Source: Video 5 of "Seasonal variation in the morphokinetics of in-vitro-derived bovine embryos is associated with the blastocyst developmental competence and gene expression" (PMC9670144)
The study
The authors collect cow oocytes from slaughterhouse ovaries in the cold and hot seasons, mature them in vitro (22 h), fertilize them with frozen semen from one bull (18 h), and culture the putative zygotes individually in a time-lapse incubator (about 190 h, KSOM medium under mineral oil, 38.5°C). They compare the timing, morphology and pattern of early cleavages between seasons.

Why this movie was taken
It is a representative example of one of the study's first-cleavage categories. It shows a single putative zygote in its culture well, in one panel. The images are greyscale transmitted red light (635 nm, ×20 objective, NA 0.35), with no fluorescent marker. The incubator images automatically every 5 min in seven focal planes; the interval between movie frames is not stated. The printed clock runs from 23.1 to 52.0 h; the paper counts time from fertilization, but does not say whether this clock does. No scale bar is visible in the frames supplied. The season of this embryo is not stated.

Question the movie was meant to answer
What happens to the number, size and arrangement of cells in this embryo over the recorded period, and when?

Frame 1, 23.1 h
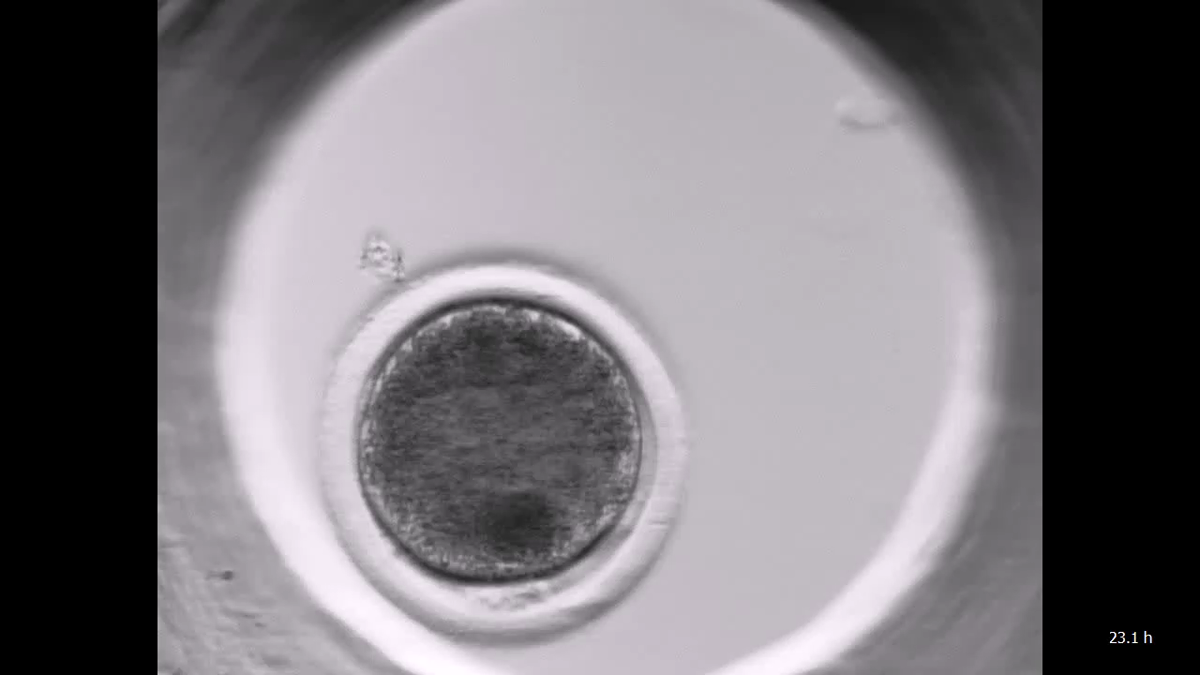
This is a putative bovine zygote, a single large cell in its first cell cycle, before cleavage, the divisions that split the egg's cytoplasm into smaller blastomeres without growth in between. Its glycoprotein coat, the zona pellucida, forms the thick pale shell and will hold any daughter cells together. The cytoplasm is nearly opaque because cow eggs are packed with lipid droplets, which scatter light and normally hide the pronuclei, so fertilization cannot be confirmed here. In bovine zygotes the sperm contributes centrioles, but the maternal and paternal chromosomes commonly first build two separate spindles, which then align, and the centrosomes have little effect on spindle structure [PMC8563290]. A contractile actomyosin ring then normally cuts the cell into two similar halves. Stored maternal RNA and protein drive these early cycles, as the main activation of the bovine embryonic genome comes around the 8- to 16-cell stage. The experiment tests whether this first division is on time, equal and cleanly two-way.

At 23.1 h the embryo is still one cell: its outline is smooth and round, with no furrow, and it nearly fills the zona. Grainy material in the narrow gap on one side may be polar body remnants. The darker cytoplasmic patch is probably clustered lipid or organelles; it does not reveal where the nucleus or spindle lies.

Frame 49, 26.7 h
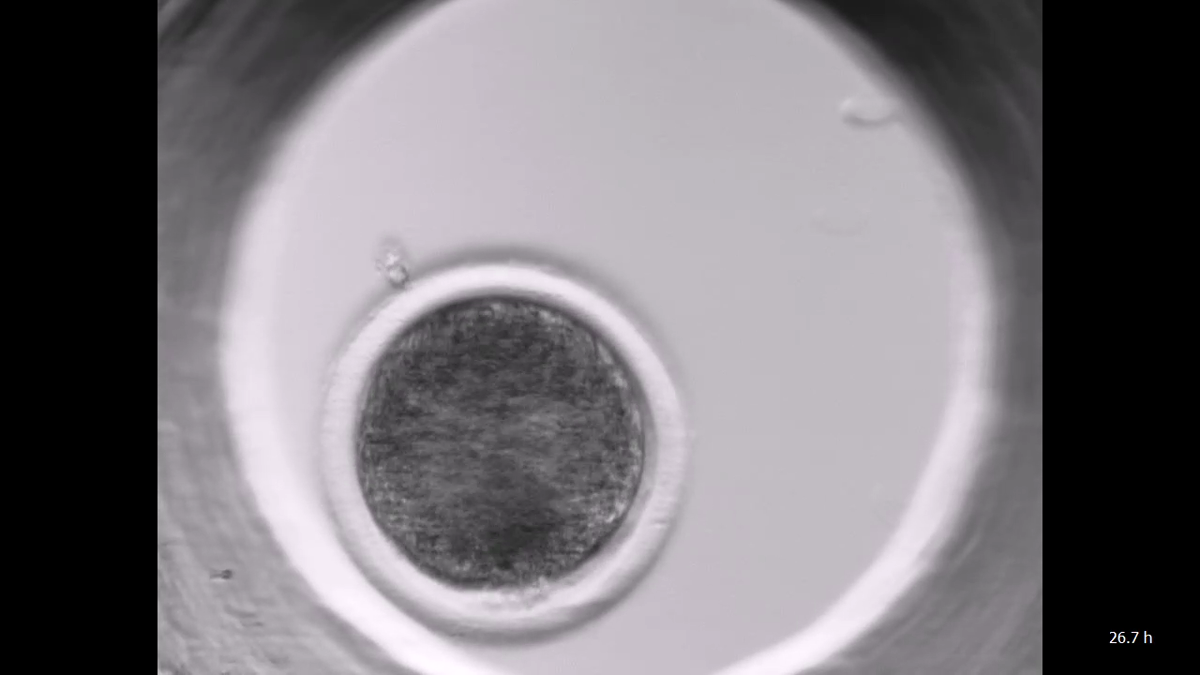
The zygote is still in its first cell cycle: it remains a single cell, with no furrow or second cell outline by 26.7 h. Its cytoplasm, however, is being reorganized. The dense patch, compact at first, loses its sharp edge gradually and is a broad, faint shadow by 26.1-26.7 h, while the clear rim beneath the cell membrane becomes patchier. Probably the clustered lipid droplets and organelles are being dispersed by the microtubule and actin networks, as the cytoskeleton is remodelled before division. Drift of the cluster out of the focal plane, or slow rotation of the cell, could look similar.

The cell also reaches slightly further into the gap where the grainy material lies, so that gap narrows. Slight relaxation of the cortex or a small change of shape could do this, but the shift is too small to show that mitosis has begun. The pronuclei and spindle remain hidden, so the stage within the cycle cannot be read.

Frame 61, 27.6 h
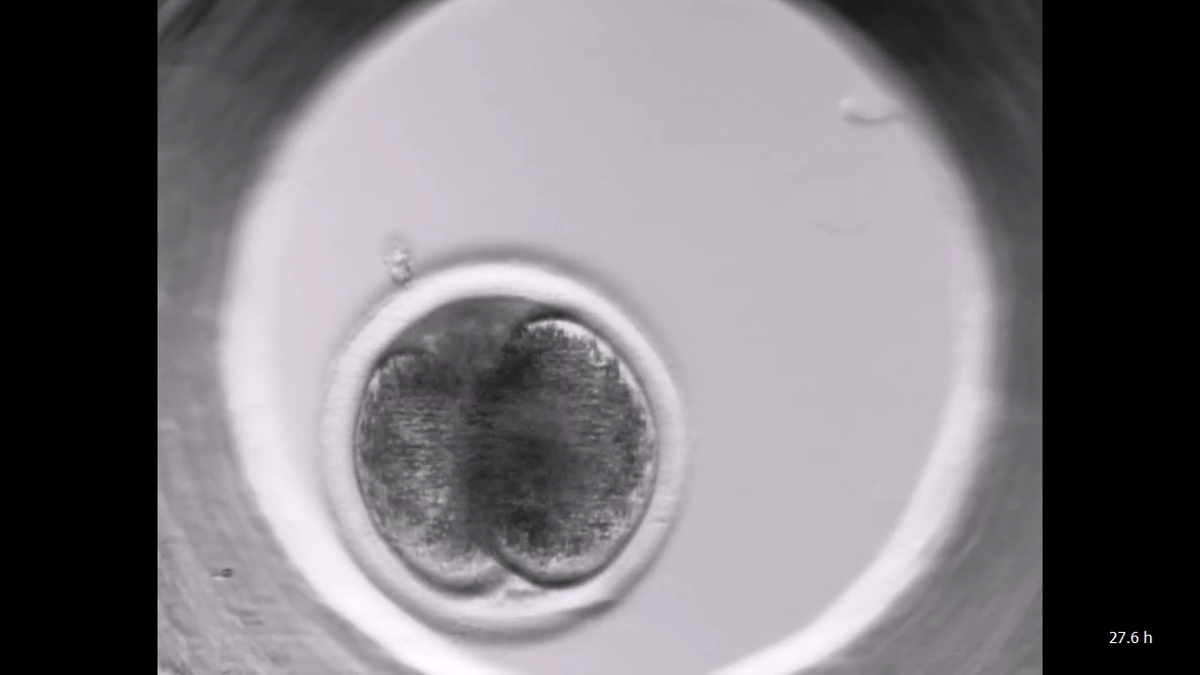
The zygote has entered its first cytokinesis, so anaphase has presumably begun inside the opaque cytoplasm. It stays round until about 27.1 h and pulls slightly away from the zona by 27.3 h. Furrows then indent opposite sides by 27.4 h, and by 27.6 h deep clefts separate two rounded lobes. The spindle probably positioned an equatorial RhoA-driven actomyosin ring, whose constriction would explain this rapid change after hours of little movement. One furrow forms beside the grainy material, which fits a cleavage plane near the polar bodies but does not prove it.

The division does not look clearly equal: one lobe appears larger and partly overlaps the other. A smooth grey zone also fills the space between them, opposite the grainy material. It could be an out-of-focus third blastomere, extruded cytoplasm, or part of either lobe, so a clean two-way split is not established. The dark midline probably reflects overlapping cytoplasm and membranes, and hides whether the cells have fully separated.

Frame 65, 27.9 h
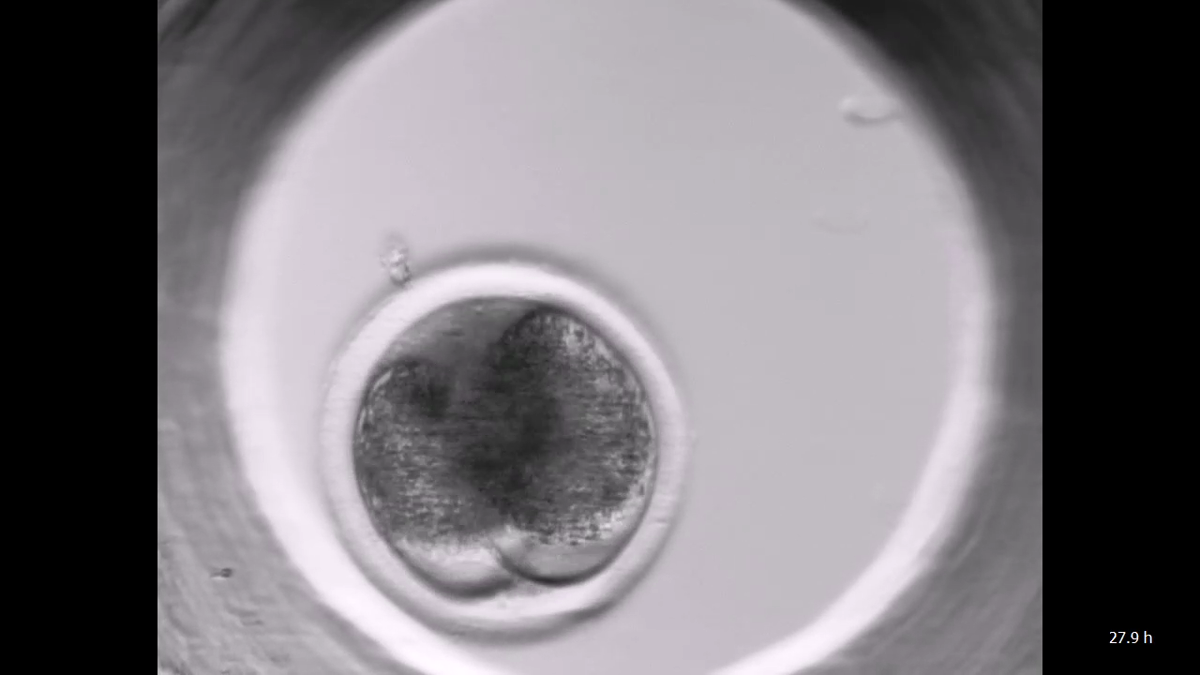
The two lobes are now redistributing their contents rather than cleaving further. In both, the granular cytoplasm retreats from the side facing the grainy material, leaving a clear cap under the membrane that is thin at 27.6 h and broad by 27.9 h. At the opposite ends the pale rims shrink and darken, and a dense patch forms at the inner tip of the smaller-looking lobe. Lipid droplets and organelles are therefore probably moving along each lobe, carried by cortical actomyosin flow or by microtubules rearranging after anaphase. Because both lobes change in the same direction, a slight roll of the whole embryo could contribute.

The clear caps reveal the two membrane outlines crossing, so the lobes overlap in depth there; whether the cytoplasmic bridge has closed is still hidden. The smooth grey zone persists with a rounded outer edge against the zona and a few granules. That makes a transient bleb less likely and keeps a third blastomere lying at another depth plausible, but no membrane yet separates it from the lobes.

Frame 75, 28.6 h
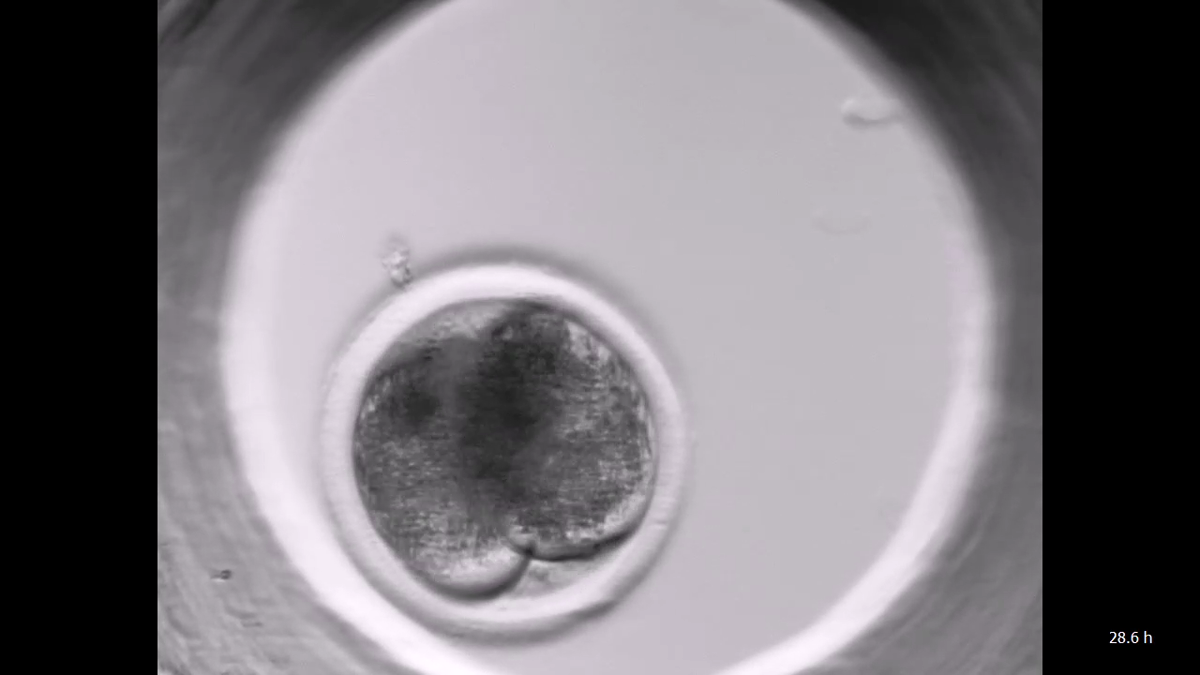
The lobes are changing shape independently after the furrowing, mostly after about 28.3 h. The larger-looking lobe draws in its clear cap: its membrane pulls back from the zona toward the granules, which shift little, opening a gap beside the grainy material. Meanwhile, the neighbouring lobe keeps its cap and bulges slightly toward that gap. These opposite movements are hard to explain by a roll of the whole embryo alone. Probably actomyosin tension is rising in one cortex and pushing cytoplasm elsewhere in that lobe, although continued ingression or tilting of that lobe could contribute.

On the opposite side, the smooth grey zone separates from the zona. Its outer edge now runs across the former notch, with a paler, probably fluid-filled space and a few granules outside it. This favours membrane-bound cytoplasm lying between the lobes, either a third blastomere or an extension of one lobe. No complete outline is visible, so the cell number remains unresolved.

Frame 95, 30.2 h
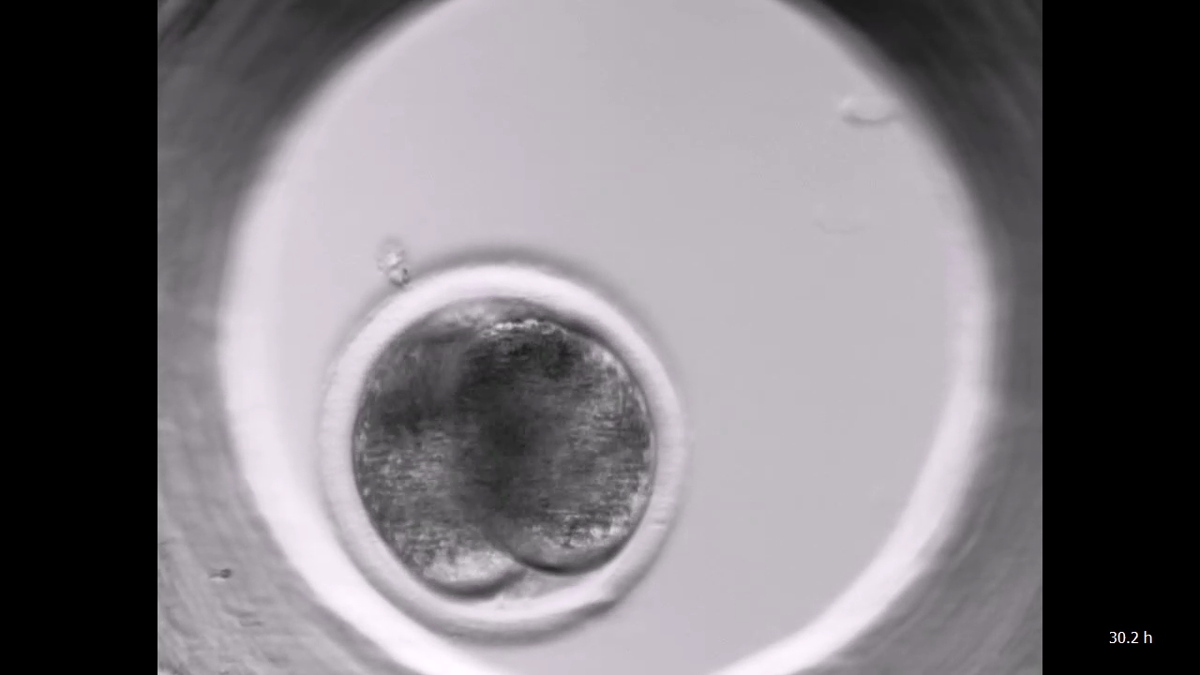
The blastomeres are relaxing after cytokinesis and settling against each other, with no new furrow. The lobe that had drawn in its clear cap reverses: its flattened, slanting edge becomes a smooth curve by about 29.1-29.4 h, then bulges slowly into the gap beside the grainy material. The neighbour's cap becomes shallower, and the lobes' outlines overlap more, so the cleft between them looks less deep by 30.2 h. The earlier retraction was therefore temporary, which weakens continued ingression as its cause. Probably cortical actomyosin tension has fallen as the cells enter interphase, letting them spread within the zona; a slight tilt could add to the overlap.

At the opposite end, granules line up along the rounded edge of the bulging lobe from about 29.9 h, making it look distinct from the smooth grey zone. That keeps a third blastomere possible, but the zone still has no complete outline. Nuclei remain hidden, so interphase is inferred.

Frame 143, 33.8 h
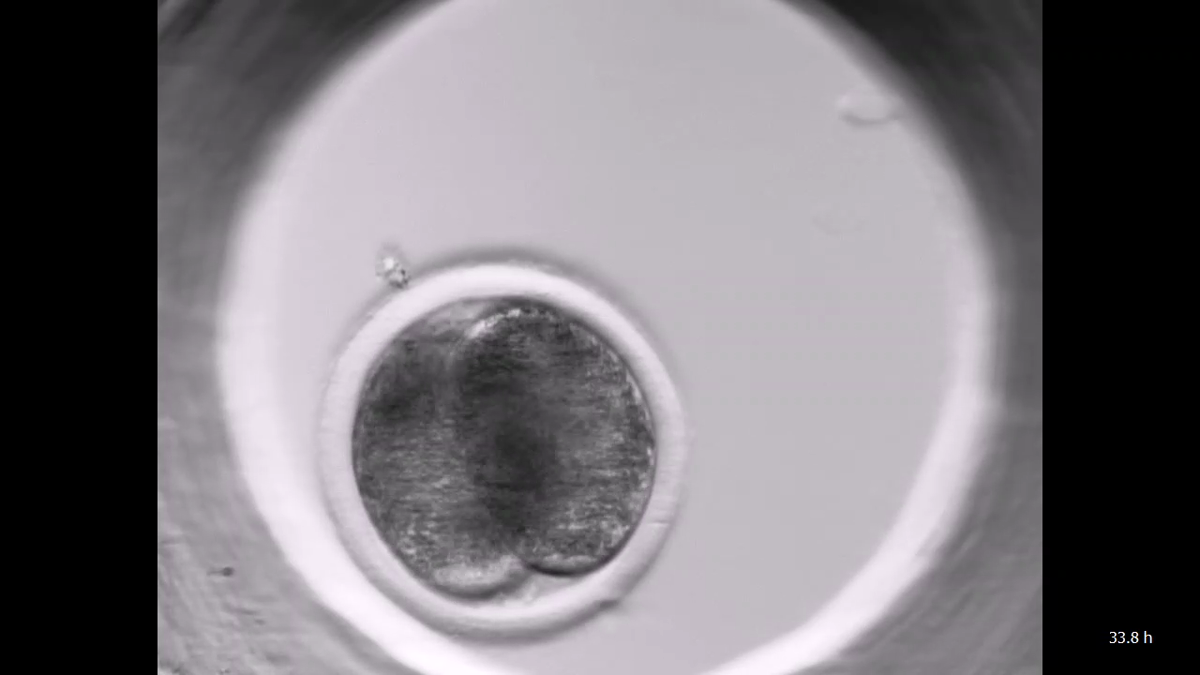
The blastomeres appear to be in a quiet stretch of their second cell cycle. From 30.2 to 33.8 h no new furrow forms, and the cleft beside the grainy material stays in place. In bovine embryos, this cycle commonly lasts around 8-10 h, during which cells copy their DNA and prepare to divide, so a pause about six hours after cleavage fits interphase; the nuclei remain hidden.

The main change is inside the bulging lobe: granules gradually refill its clear cap, leaving only a thin rim by 33.8 h. This partly reverses the earlier clearing, probably as interphase microtubules and relaxed cortical actin let lipid droplets and organelles spread out again. The neighbour keeps a pale cap, so the two cells do not redistribute their contents equally.

At the opposite end, the bulging lobe's rounded edge becomes easier to follow beside the smooth grey zone. That makes the zone less likely to belong to this lobe, but it could still be part of the neighbour or a third blastomere.

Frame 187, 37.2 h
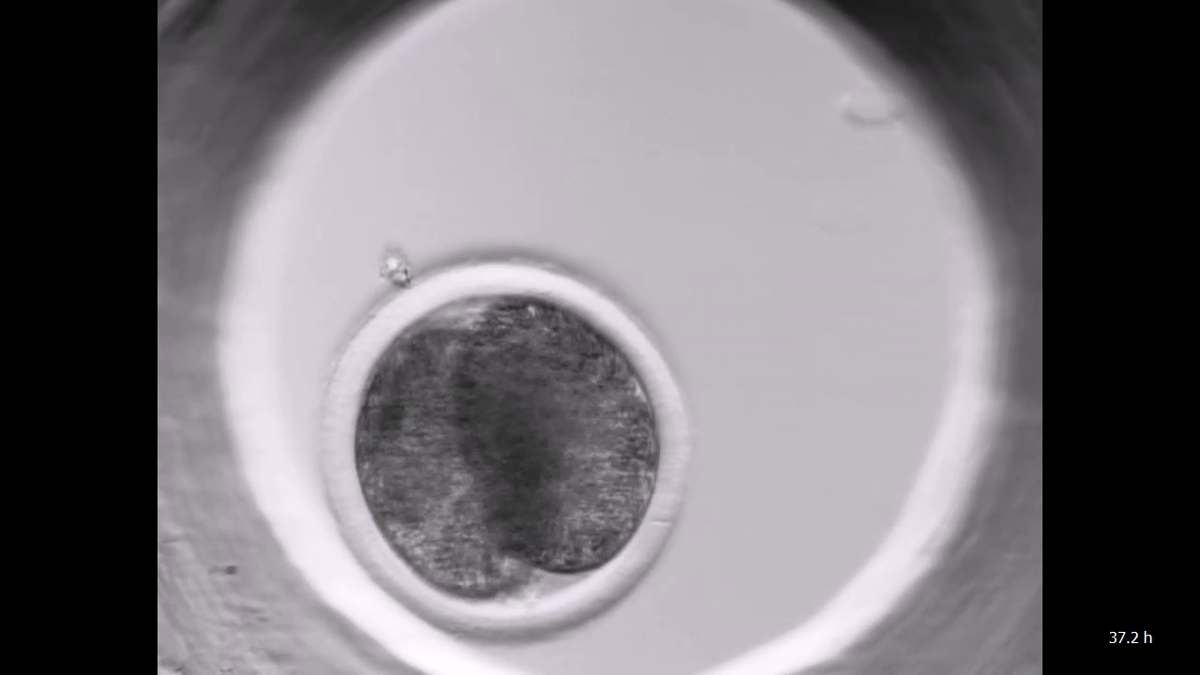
The blastomeres are still in the long gap between divisions: no new furrow forms by 37.2 h, nearly ten hours after the first cleavage, and the cleft beside the grainy material holds its place and depth. In normally dividing bovine embryos the median first and second cleavages are 9.7 h apart [PMC9604948], so mitosis is due about now, but the cells show no clear rounding or retraction.

The neighbour now redistributes its contents as the bulging lobe did earlier. Granules creep into its pale cap from about 34.9 h and reach almost to the membrane by 37.2 h. The earlier inequality was therefore partly a delay, probably because lipid droplets and organelles spread more slowly in this cell during interphase; a small focal change could add to the effect.

At the opposite end, the notch between the lobes becomes shallower as the cells spread. The bulging lobe's bright granular edge fades and the smooth zone becomes a streaky pale wedge above the neighbour's granules. With no separate outline, it may be clear cytoplasm or fluid space, so a third blastomere remains unproven.

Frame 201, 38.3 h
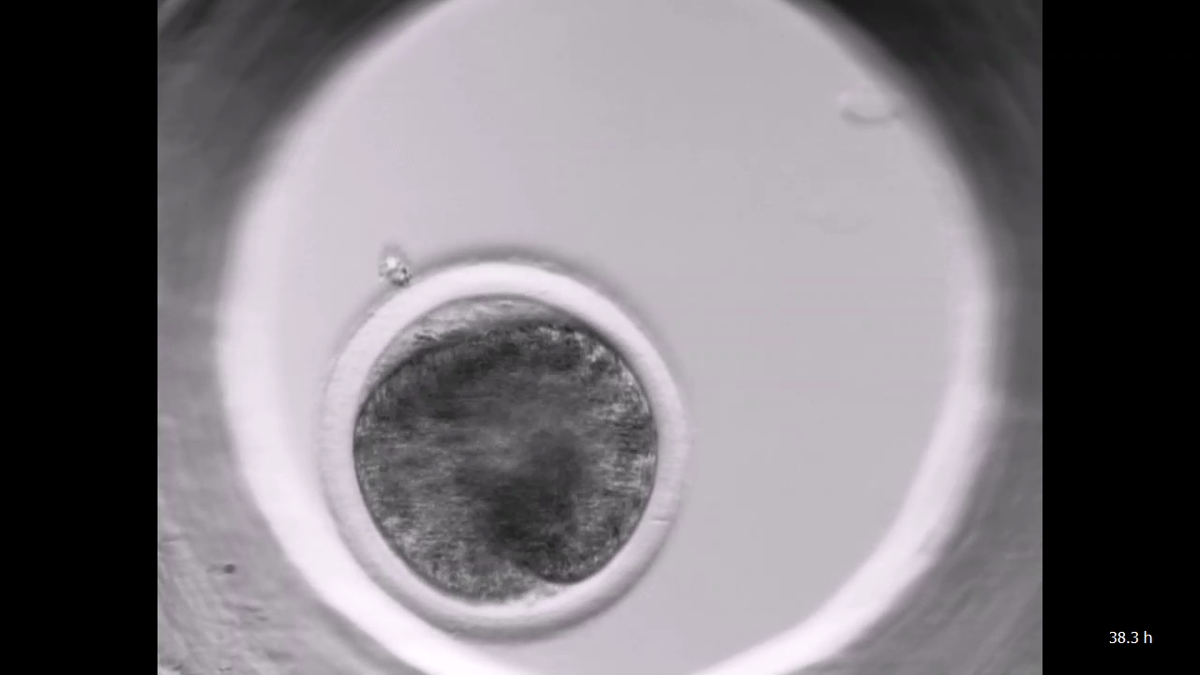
The quiet stretch is ending: the two blastomeres lose part of the boundary between them and then retract, probably as they approach or enter their second mitosis. On the side opposite the grainy material, the cells spread into the pale wedge after 37.2 h and the notch there flattens, so one continuous arc replaces two lobes by 38.0 h. Only then, between 38.0 and 38.3 h, does this surface pull clearly back from the zona, and the embryo's projected area falls by about 5%. A slight retraction preceded the first furrow too, and rising cortical actomyosin tension as cells round for mitosis would explain both. The timing, 10.5-11 h after first cleavage, is only a little longer than the 9.7 h between median first and second cleavages in normally dividing embryos [PMC9604948].

The dark overlap band vanishes from that half, remaining only near the grainy material. There, the bulging lobe pushes toward the zona and the cleft shrinks to a shallow notch, but it persists. The blastomeres may be starting to merge from one end; one cell sliding or tilting over the other could also hide the boundary.

The wedge now lies outside a sharp cell edge, favouring fluid space with debris over a third blastomere. No new furrow is visible yet.

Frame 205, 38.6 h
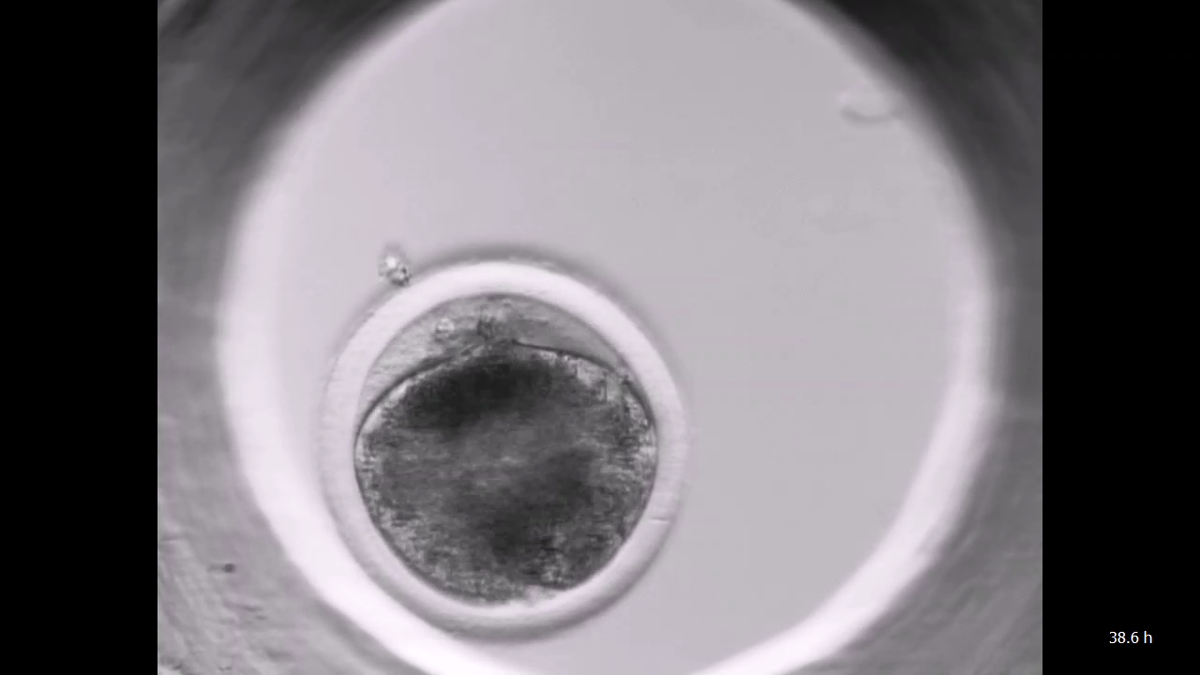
The embryo is now changing shape strongly, as its cortex contracts without a clear furrow. The surface opposite the grainy material keeps retreating between 38.3 and 38.6 h, until the projected area is at least a tenth smaller than before the retraction, and its smooth arc breaks into two edges meeting at a shallow corner. A small notch with a short line running inward also appears on one flank, near the zona. Either could be an early furrow, but neither is a cleft yet. Clear patches form under the membrane beside these edges while a dense patch darkens beneath one of them. This resembles the clearing seen around the first cleavage and probably reflects lipid droplets and organelles being moved by cortical contraction and a changing microtubule network.

Beside the grainy material, the original cleft is still present as a shallow notch, and that edge does not bulge to compensate, so cytoplasm has probably shifted in depth. The corner lies near where the opposite notch had flattened, so two existing cells sliding past each other or partly merged could also give it, and the cell count is uncertain. The widening space holds small granular bodies, probably polar body remnants or fragments, which strengthens its reading as fluid rather than a third blastomere.

